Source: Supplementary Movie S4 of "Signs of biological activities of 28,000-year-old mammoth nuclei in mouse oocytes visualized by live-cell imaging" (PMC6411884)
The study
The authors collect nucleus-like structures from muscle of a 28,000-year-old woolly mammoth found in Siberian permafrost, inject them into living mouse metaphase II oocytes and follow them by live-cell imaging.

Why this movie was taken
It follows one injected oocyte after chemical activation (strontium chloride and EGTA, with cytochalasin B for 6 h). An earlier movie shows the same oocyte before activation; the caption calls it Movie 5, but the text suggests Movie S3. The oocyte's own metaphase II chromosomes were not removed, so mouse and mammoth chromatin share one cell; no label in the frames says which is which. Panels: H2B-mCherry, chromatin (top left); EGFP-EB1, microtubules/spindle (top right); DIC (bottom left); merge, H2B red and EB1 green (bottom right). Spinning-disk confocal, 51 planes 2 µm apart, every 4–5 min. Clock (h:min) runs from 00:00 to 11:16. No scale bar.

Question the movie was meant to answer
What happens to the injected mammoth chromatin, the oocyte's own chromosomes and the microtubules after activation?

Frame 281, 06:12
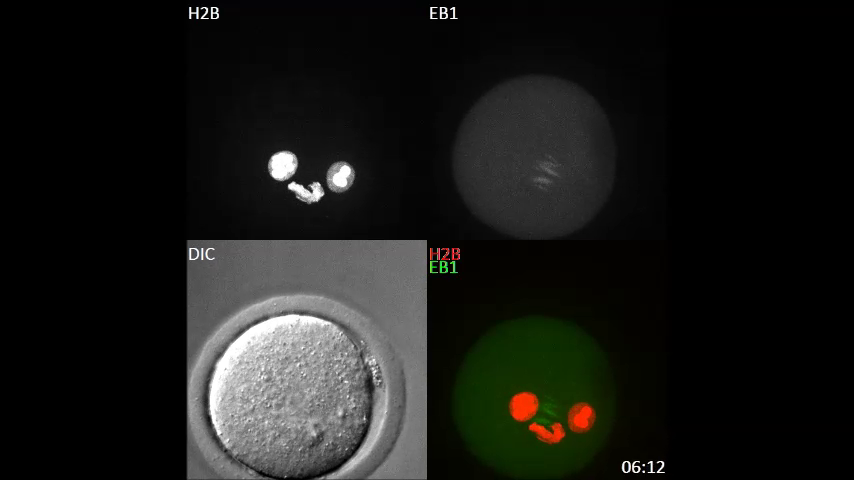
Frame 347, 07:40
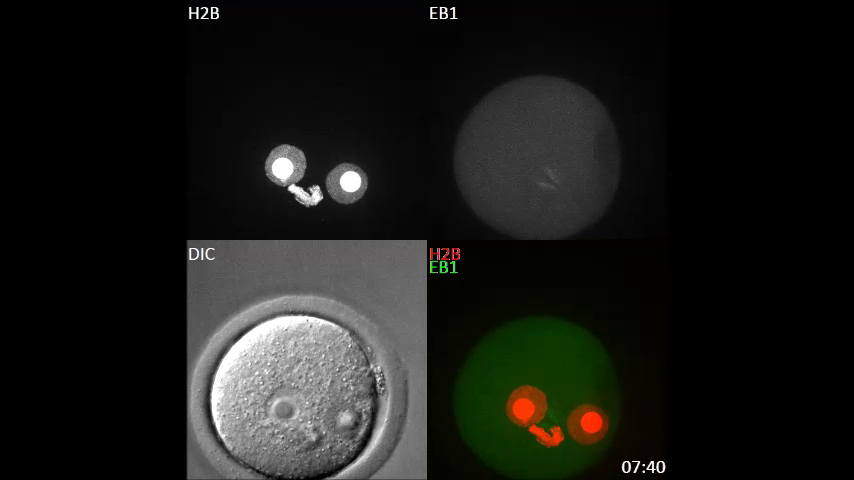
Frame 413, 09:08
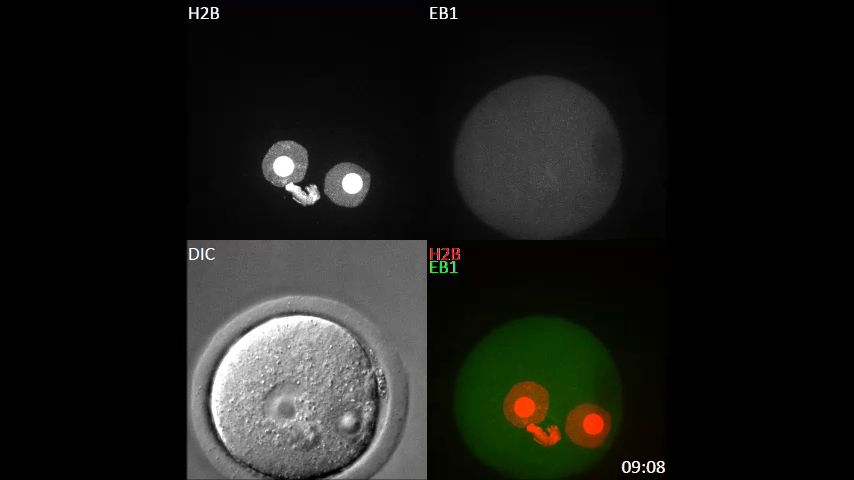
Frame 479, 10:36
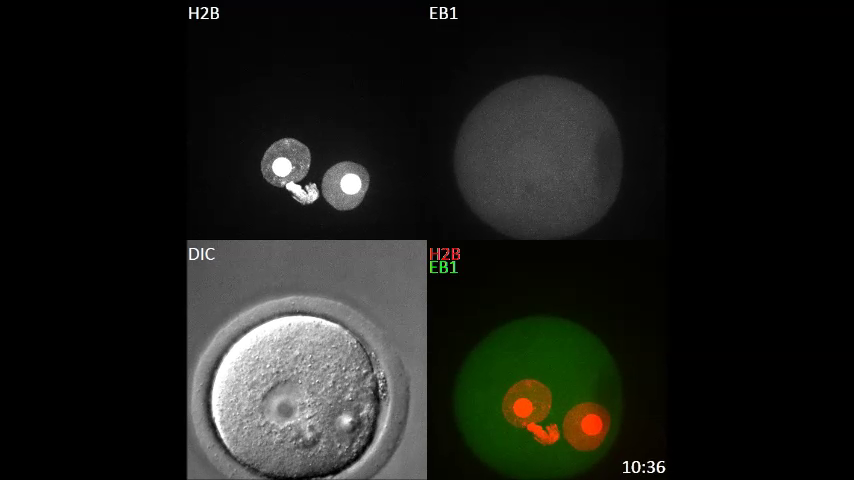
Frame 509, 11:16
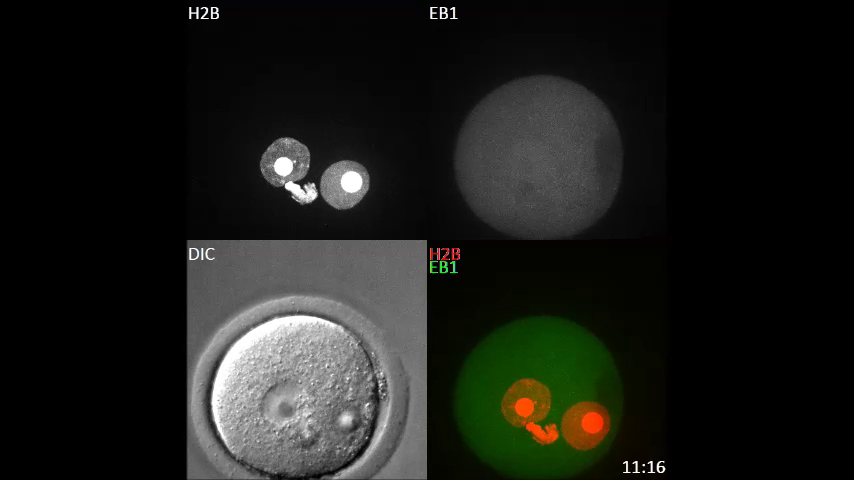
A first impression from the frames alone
Bright chromatin patch inside the inner pronucleus, facing the arm of the mammoth mass and keeping that position as the nucleus grows. Seen: from about 06:48 an H2B patch lies inside the inner pronucleus, opposite the arm tip, first between sphere and arm and later at the rim. It stays there to 11:16 although the nucleus swells and drifts. The outer pronucleus, not touched by the mass until the end, shows no equivalent patch. Inference: ancient chromatin may be partly taken into a working mouse pronucleus, as the absorbed fragment, as a thread still joined to the mass, or as the arm tip enclosed in the envelope. Mouse heterochromatin anchored where the envelope is pressed is a plain alternative. A fixed contact point on a growing nucleus fits physical attachment better than chance overlap.

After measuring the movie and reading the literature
Bright chromatin spot beside presumed mammoth mass
In one injected mouse egg, one of the two nuclei holds a bright chromatin spot next to the injected mammoth mass; the source paper already points at this place as mammoth chromatin that entered the nucleus, but nothing in the images rules out ordinary mouse chromatin.

What cannot be tested comes first: the two genomes are not labelled apart, no single planes are given, and the chromatin is saturated from about 04:28 to 06:40, in the merge panel too. The patch is seen; its origin is inferred, in one oocyte.

The patch is real. In the inner pronucleus, on the side facing the arm of the injected mass, H2B signal stands out from about 06:40, when the saturated bright spheres finish fusing. In a ring round the sphere, this side was the brightest direction in 36 of 36 time points up to about 09:00, but in only 20 of 34 afterwards. In the outer pronucleus the same measure gave 0 of 36 and 1 of 34. Four pronuclei in two other movies, none touching a mass, lack such a patch.

A small fragment is the best candidate. It leaves the injected mass before activation, later lies between the arm and the inner anaphase set, and at 04:20-04:28 stretches, touches the lower edge of that set and stops being separate. The patch emerges about two hours later on the same side.

Two of the first reader's arguments do not hold. A fixed position does not show attachment: spots at the top and right of the same nucleus, away from the mass, also keep their bearing while the nucleus grows from 1134 to 1942 pixels. Nor does an enclosed arm tip explain the start: at 06:44-07:04 a dark gap separates nucleus and arm, which are bridged in the image only after about 09:04.

The main rival is ordinary mouse heterochromatin. In mouse one-cell pronuclei it coats the nucleolus precursor bodies, runs as filaments to the rim and forms rim foci in 74% of female pronuclei. These bodies also fuse from many into one, just as happens here before the patch appears, and the later spots show that this nucleus makes bright foci without contact. Against it, the early patch is unusually strong and one-sided. I give the fragment about 48% and this rival about 40%.

The idea is already in the paper. The text calls part of the mammoth chromosomes 'apparently incorporated', Fig. 3h has an arrow on this place at 07:08, the movie caption says the piece entered the pronucleus at about 5:00, and Table S9 lists it for one oocyte. What is left is the course after 07:08, and that weakens the paper's reading rather than strengthening it. DNA FISH with elephant and mouse-satellite probes, or single planes of the original stack, would decide.

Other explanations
1. Mouse pericentromeric heterochromatin, or a last small nucleolus precursor body fusing with the large one (about 40%). FOR: the patch begins as a tail on the sphere just as several H2B-bright bodies fuse. Mouse one-cell pronuclei normally have heterochromatin shells round these bodies, foci at the rim (74% of female pronuclei) and filaments from body to rim (PMC3517311). Other foci appear in the same nucleus. AGAINST: no equally strong early patch in the outer sister nucleus (0 of 36) or in 4 other pronuclei; a merely fusing body should not persist at the rim to 11:16. Not tested: uninjected activated oocytes.
2. Arm tip or joining thread enclosed by, or overlapping, the envelope (about 8%). FOR: patch and arm are bridged after about 09:04. AGAINST as origin: at 06:44-07:04 a dark gap of 20-30 grey levels separates nucleus and arm. It may well add light later.
3. Chromatin above or below the nucleus, or a display artefact (about 4%). AGAINST: present in every early time point and moves out with the rim. Not excluded without single planes.
Attachment to the mass: a fixed bearing is not evidence for it, since spots far from the mass also keep theirs.

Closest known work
Nearest: PMC6411884 (source; passages, Figs 3 and 4 and supplement opened): same oocyte, same event, same place marked. Left over: the patch's course after 07:08, the later foci elsewhere, and the missing identity test.
PMC3517311 (opened, passages): 3D-FISH of mouse one-cell pronuclei; heterochromatin shells, rim foci and filaments from precursor body to rim. Same appearance, but fixed normal zygotes without foreign chromatin.
PMC6101414 (opened, passages): live H2B-mCherry imaging of mouse zygotes and clones; several precursor bodies fuse into one. Explains the fusion before the patch; no foreign fragment.
PMC7348780 (opened, passages): review of heterochromatin rings round these bodies.
PMC6713701 (opened, passages): nuclei put into non-enucleated goldfish oocytes; no fragment tracked into a pronucleus in the passages read.
PMC7502055 (abstract only): a minority of micronuclei rejoin the main nucleus in HeLa cells.

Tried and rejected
Fixed bearing as a sign of attachment: rejected. Arm overlap as origin: rejected for 06:44-07:04. Following the fragment through saturation in the merge panel: failed (a first crop in a check was misplaced; repeated in a check, still saturated). Comparing brightness of fragment (2200-3200) and early patch (500-1800): not used, because the display is saturated, the sector is clipped and H2B loading changes. The local-background spot detector misses the early patch against the saturated sphere, so its early blanks do not count. One S2 elephant pronucleus lies under the clock text and was not measured.

